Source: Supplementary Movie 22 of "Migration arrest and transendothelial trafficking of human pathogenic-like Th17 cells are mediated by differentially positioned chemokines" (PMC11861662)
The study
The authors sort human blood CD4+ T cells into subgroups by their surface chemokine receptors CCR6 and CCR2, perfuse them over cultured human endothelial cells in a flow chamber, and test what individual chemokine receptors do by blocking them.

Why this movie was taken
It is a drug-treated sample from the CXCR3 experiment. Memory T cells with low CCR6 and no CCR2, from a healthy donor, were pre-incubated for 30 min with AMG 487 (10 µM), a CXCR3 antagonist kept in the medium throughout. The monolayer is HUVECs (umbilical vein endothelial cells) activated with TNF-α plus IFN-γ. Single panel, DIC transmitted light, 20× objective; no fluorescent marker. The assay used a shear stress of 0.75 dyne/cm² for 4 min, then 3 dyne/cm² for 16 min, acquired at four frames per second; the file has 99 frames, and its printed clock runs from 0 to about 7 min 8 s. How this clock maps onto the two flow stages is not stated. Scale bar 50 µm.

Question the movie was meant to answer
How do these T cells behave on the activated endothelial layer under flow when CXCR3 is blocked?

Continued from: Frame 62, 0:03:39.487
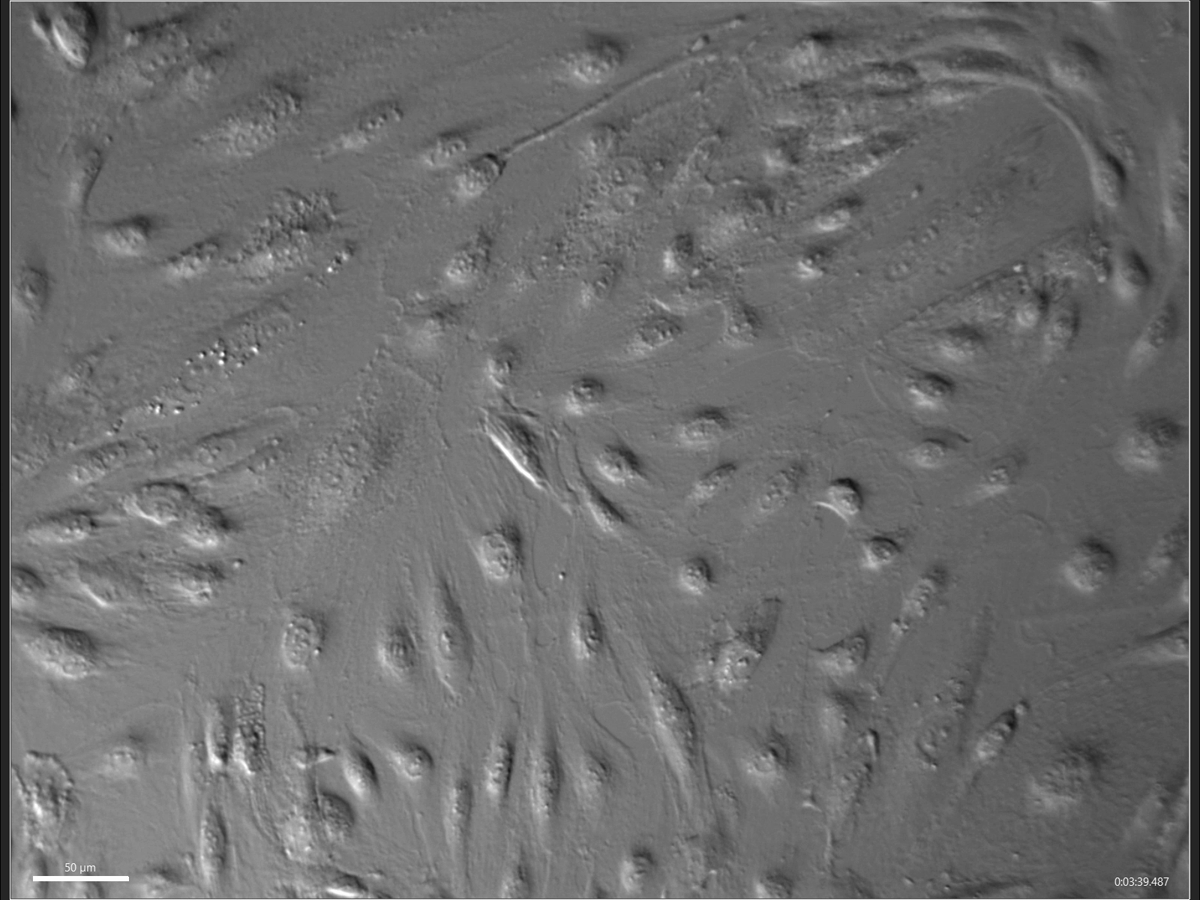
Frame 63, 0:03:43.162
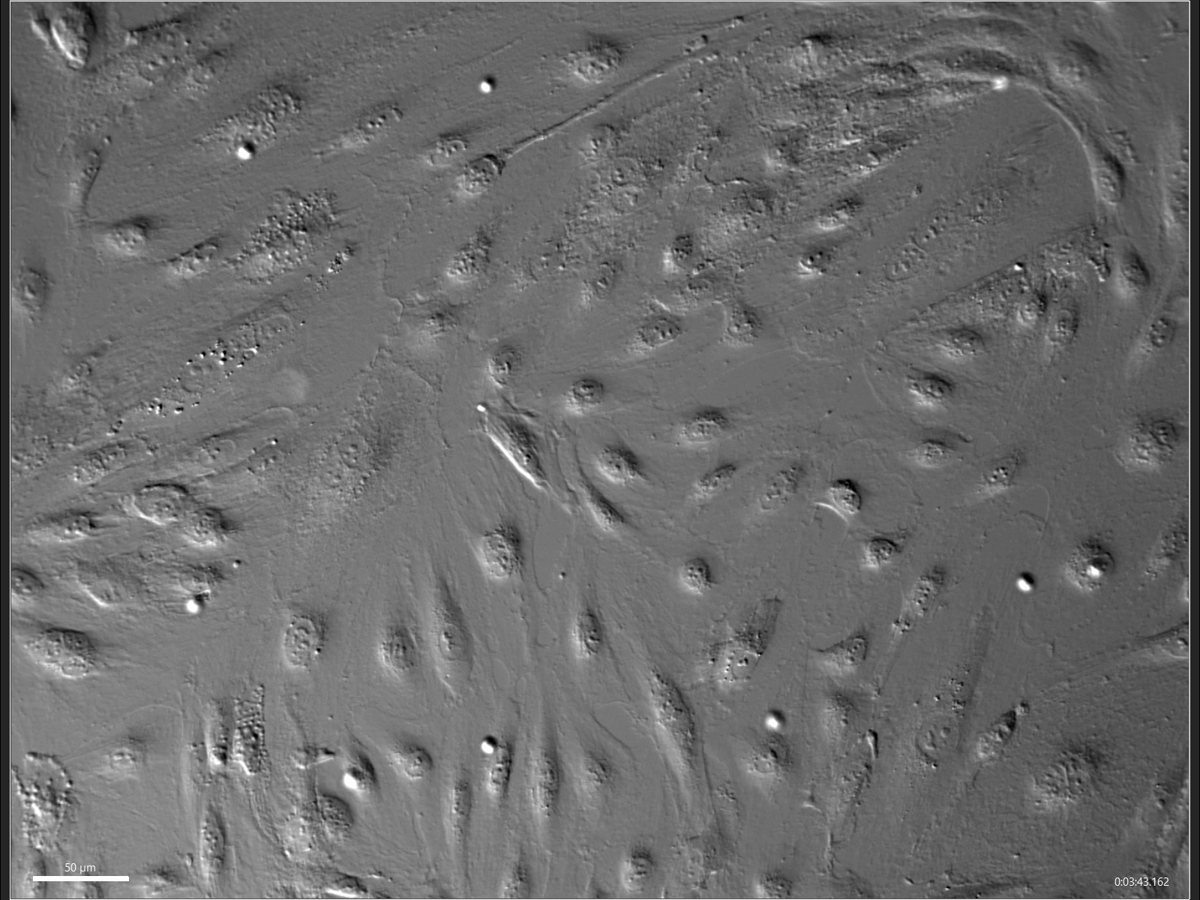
The flow disturbance has passed within 3.7 s, and T cells are again close to the endothelium. About eight or nine round, sharply focused bodies of lymphocyte size now lie scattered over a layer that had none at 3:39, one of them directly over an endothelial nucleus, while a paler, defocused disc is probably a T cell higher in the stream. The endothelial nucleoli and granules are crisp again too.

This is the same loss and return seen at 2:48–2:52, so 3:39 was not the start of a sustained shear step. A repeated brief surge points to the perfusion system, perhaps pump or reservoir switching, which is a guess.

So many T cells reappearing together and so widely spread suggests delivery by the stream rather than gradual capture. None has flattened or polarized, so integrin-mediated arrest remains unproven, and a single frame cannot separate tethered cells from passing ones. The HUVEC sheet came through intact.

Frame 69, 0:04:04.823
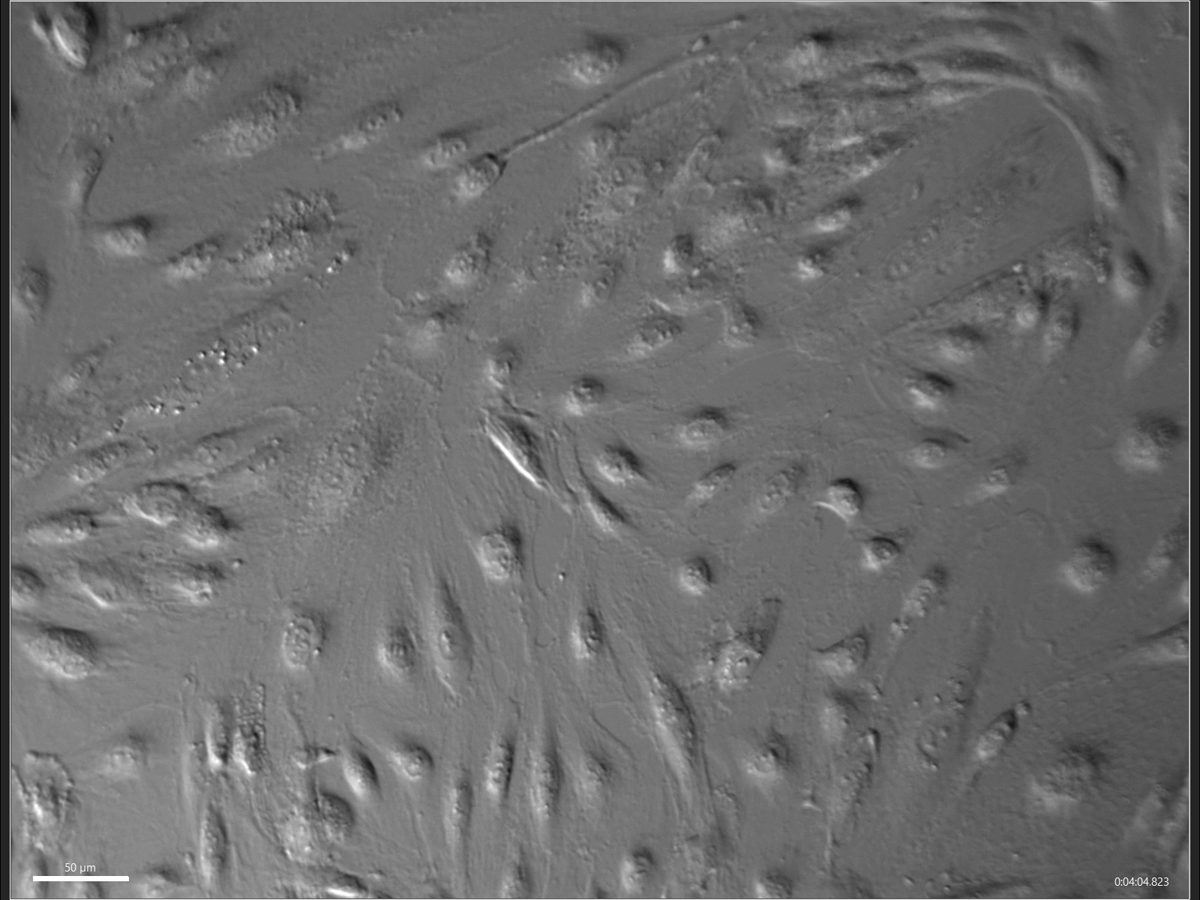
The eight or nine T cells back at 3:43 were also travelling over the endothelium rather than held: by 3:46 five of them can be matched to positions about 125–190 µm further downstream, roughly 35–50 µm/s, along the same direction as before. The five to ten T cells seen near the layer over the next ten seconds keep changing position in the same way, and none stays put.

By about 4:01 only a few T cells remain visible, most of them drawn out along the direction of travel, so the stream has quickened. At 4:04 the HUVECs carry no recognizable T cell, and their nuclei and granules have softened in focus, as in the two earlier surges.

None of these T cells has flattened or polarized, so I see no integrin-mediated arrest among them. Weak activation without CXCR3 signalling is plausible, but an uneven stream would also shorten contacts, and cells moving together may be drifting rather than bound. The 4 min step to 3 dyne/cm² is possible, though only continued clearance would distinguish it from another surge. The HUVEC sheet remains intact.

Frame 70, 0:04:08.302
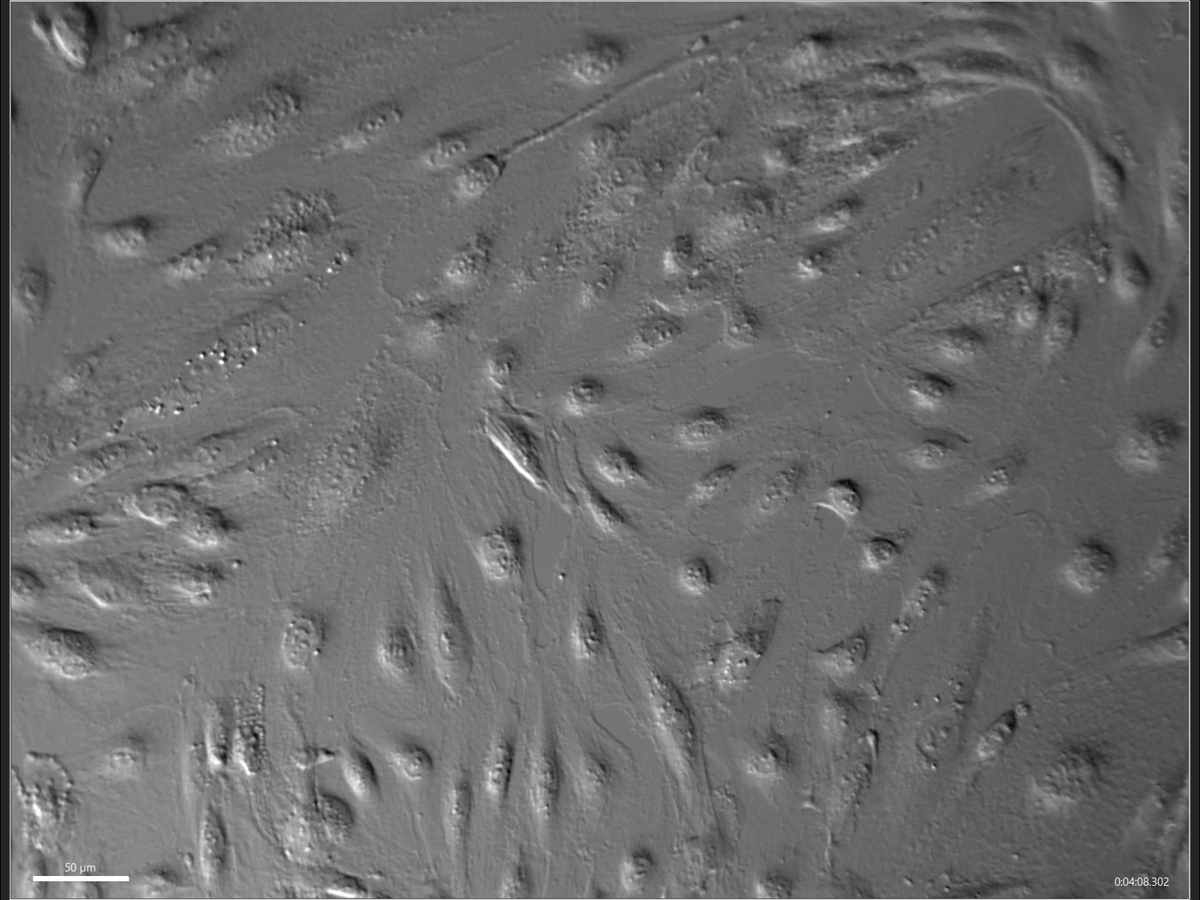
The endothelium stays bare of T cells this time, unlike after the surges at 2:48 and 3:39, when round cells were back within about 3.5 s. At 4:08 the HUVEC nuclei and granules are crisp again, so a T cell resting on the layer should be recognizable, yet I see none, either round or flattened. The few specks beside endothelial cells are too small and were already there.

This favours the step to 3 dyne/cm² at about 4 min, with T cells now passing too fast to be imaged as bodies, though two samples are few and a gap in cell supply would look the same.

If it is the step, no T cell in this field entered the higher-shear stage firmly arrested. That fits too little chemokine-triggered LFA-1 and VLA-4 activation without CXCR3, but only an untreated comparison could attribute it to the drug. The HUVEC sheet is unchanged, so endothelial detachment does not explain the loss.

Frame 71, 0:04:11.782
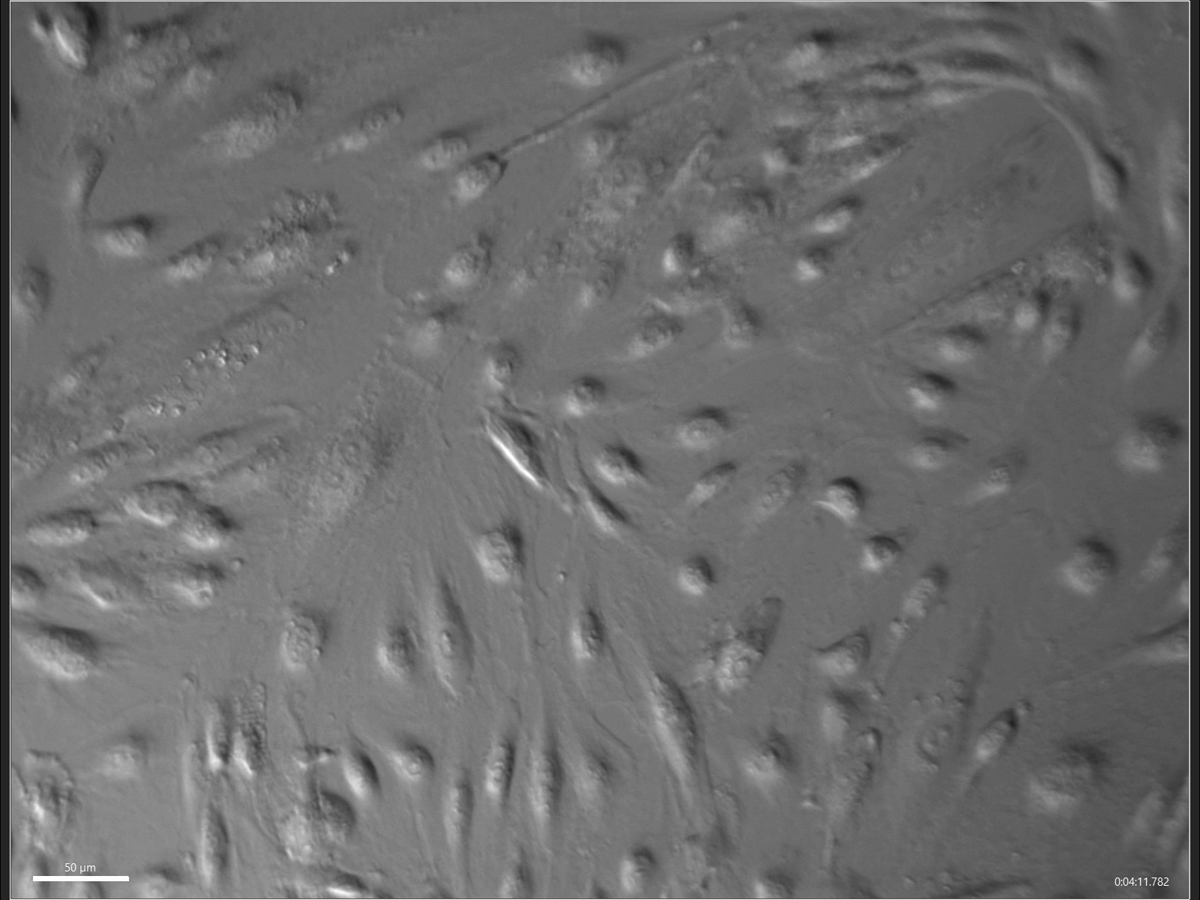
The endothelium remains free of T cells for a third consecutive sample, about 7 s since 4:04 and longer than either earlier surge kept it clear. That modestly strengthens the case for sustained faster flow, probably the step to 3 dyne/cm², although an interrupted T cell supply would also leave the layer bare. I see no round body or new flattened cell among the HUVECs, and the small speck beside one endothelial nucleus was already there.

The HUVEC granules and nucleoli have softened again, so a thin, spread T cell could be missed here, but the sharp view at 4:08 also showed none. Because the layer was bare both in and out of focus, softening alone is not a reliable sign of a flow change; pressure pulses or focal drift could cause it.

T cells without CXCR3 input therefore still show no durable integrin-mediated arrest, though this bare interval cannot separate failed arrest from absent delivery. The HUVECs keep their shapes and contacts.

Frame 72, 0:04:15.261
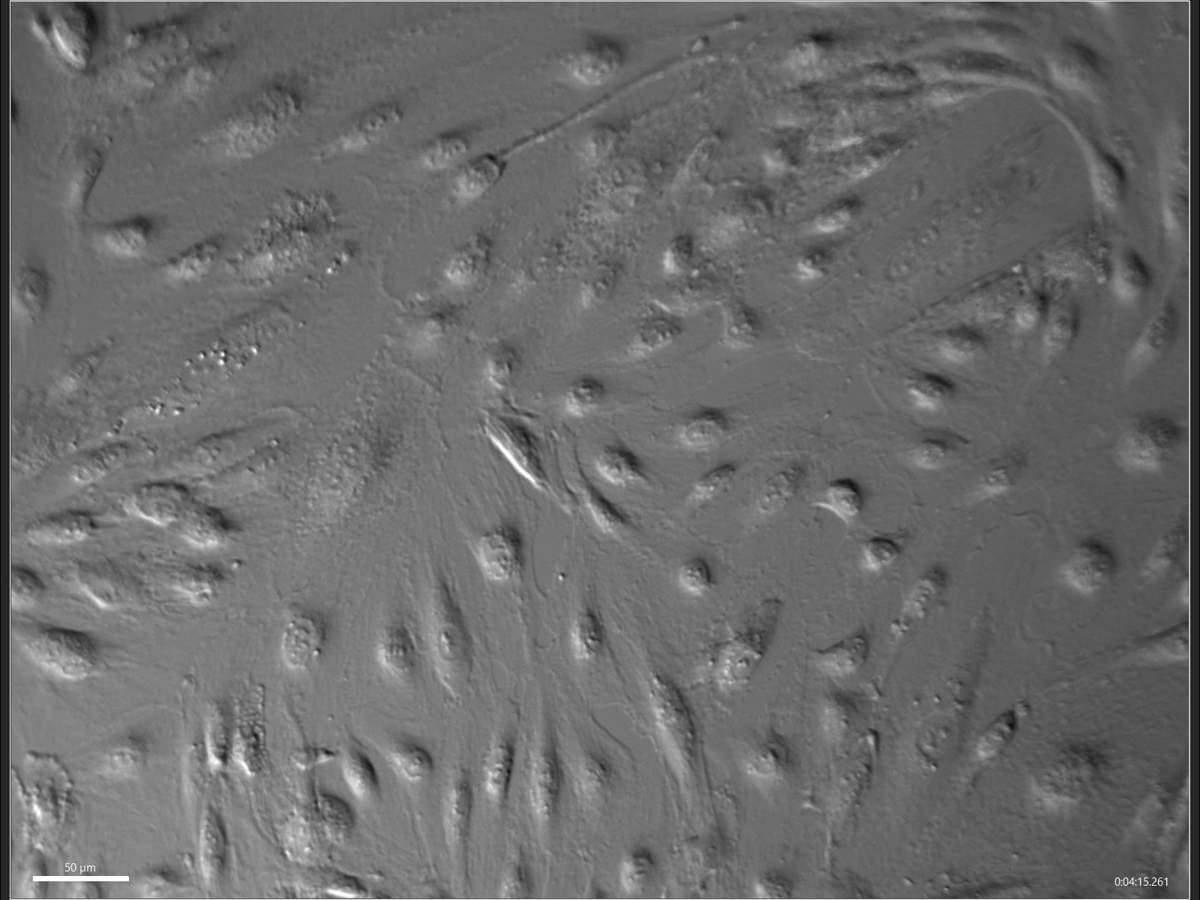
The endothelium is still bare of recognizable T cells about 10 s after they vanished at 4:04. Focus has recovered only partly: nucleoli and larger granules can be made out again, but the HUVEC detail is about as soft as in the surges at 2:48 and 3:39 and softer than at 4:08. A thick, round T cell resting on the layer should still stand out, and I find none, whereas a thin, flattened one, or one beneath the layer, could be missed. The best evidence against flattened cells is still the clearer view at 4:08.

After the two earlier surges, T cells and sharp focus returned together within one sample. Here neither has fully returned after three, which further favours sustained faster flow, probably the 3 dyne/cm² stage, or an interrupted supply. A few very faint, defocused patches above the layer may be T cells high in the stream, but nothing settles. If few are arriving near the wall, the integrins are hardly being tested. The HUVECs keep their shapes and contacts.

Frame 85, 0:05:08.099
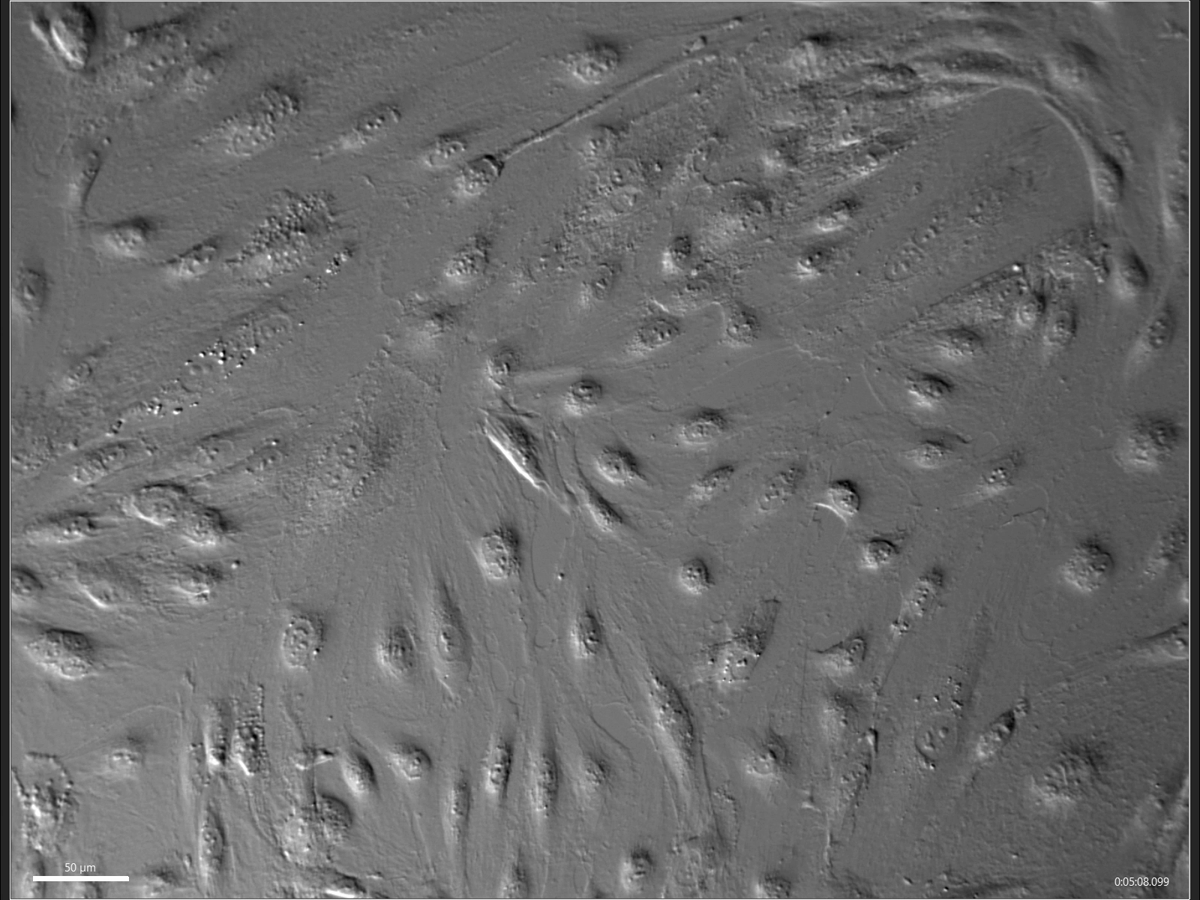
The endothelium has now stayed bare of T cells for about a minute, far longer than after either earlier surge, so sustained faster flow, probably the 3 dyne/cm² stage, is the best explanation. In companion recordings of the same assay, moving T cells also disappear just after 4:00, while those already attached stay on the endothelium. I find no round or polarized T cell here at any sample. The layer is soft until about 4:30, so thin cells are excluded only later, as HUVEC granules and nucleoli sharpen towards 5:08.

Faint streaks show that some cells are still passing: one about 100 µm long at 4:36 and another about 40 µm long at 5:08 beside an endothelial nucleus near the centre, both along the direction in which T cells moved earlier. They are probably T cells swept past during the exposure, which weakens my alternative of a fully interrupted supply, though two streaks say little about how many.

Fast-moving T cells have little time to form selectin or VCAM-1 bonds, so new capture should be rare here even with CXCR3 working. The more telling result is that no T cell carried over from the slower stage remains on this patch, consistent with too little integrin activation. The HUVECs keep their shapes and contacts.

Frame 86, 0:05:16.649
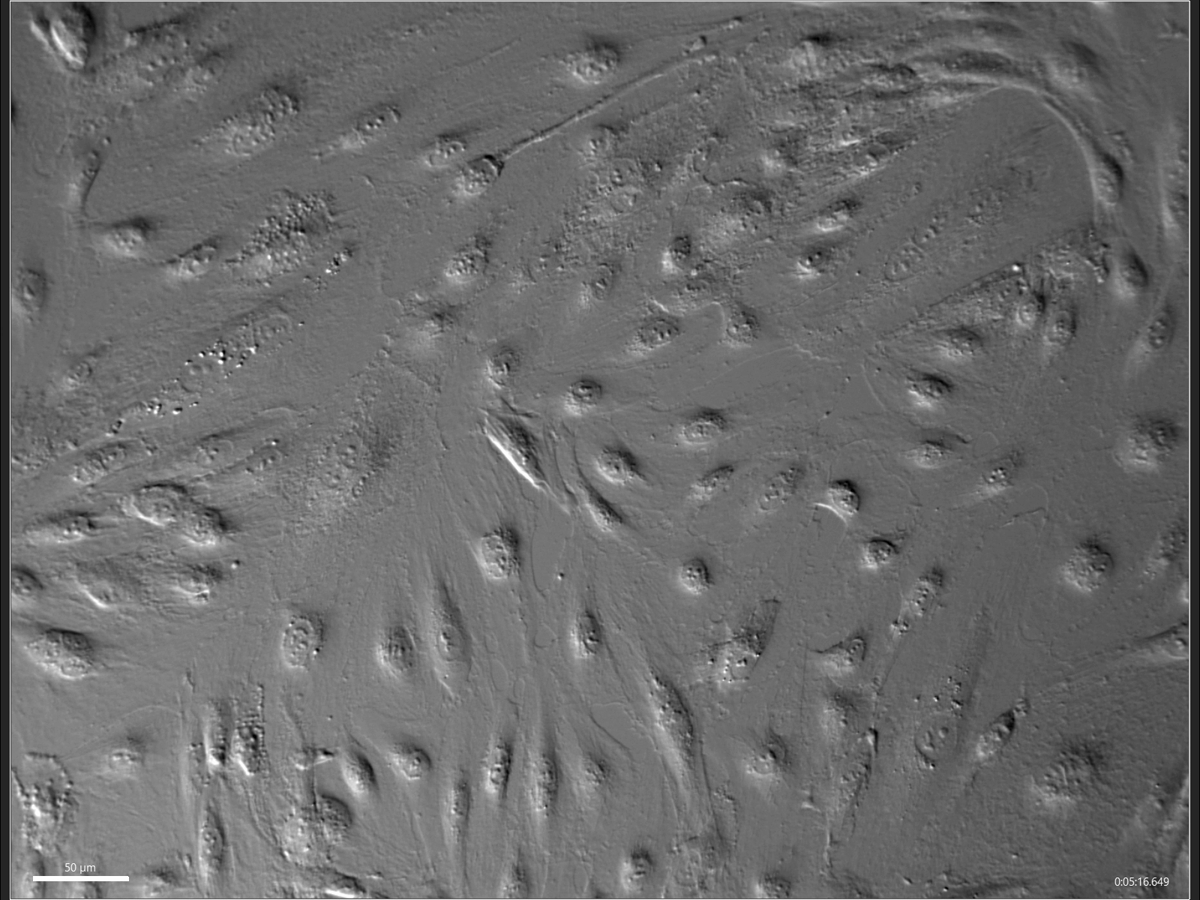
The endothelium still holds no T cell, and the faint streak beside the central endothelial nucleus at 5:08 has gone, leaving the nucleus and surrounding membrane as before. Its disappearance supports my reading of a T cell swept past in the stream, rather than a fibre or ridge belonging to the endothelium. It left no T cell bound nearby, so if it touched the layer, the contact did not become arrest.

Otherwise the system did not visibly change. The HUVEC nucleoli, granules and thin borders are sharp, so a round or flattened T cell should show, and the small dark specks among the endothelial cells were already there. This adds to the case that T cells without CXCR3 input carried no firm adhesion into the faster stage here, probably through weak integrin activation. With delivery so sparse or fast, it says little about how efficiently new cells could be captured.

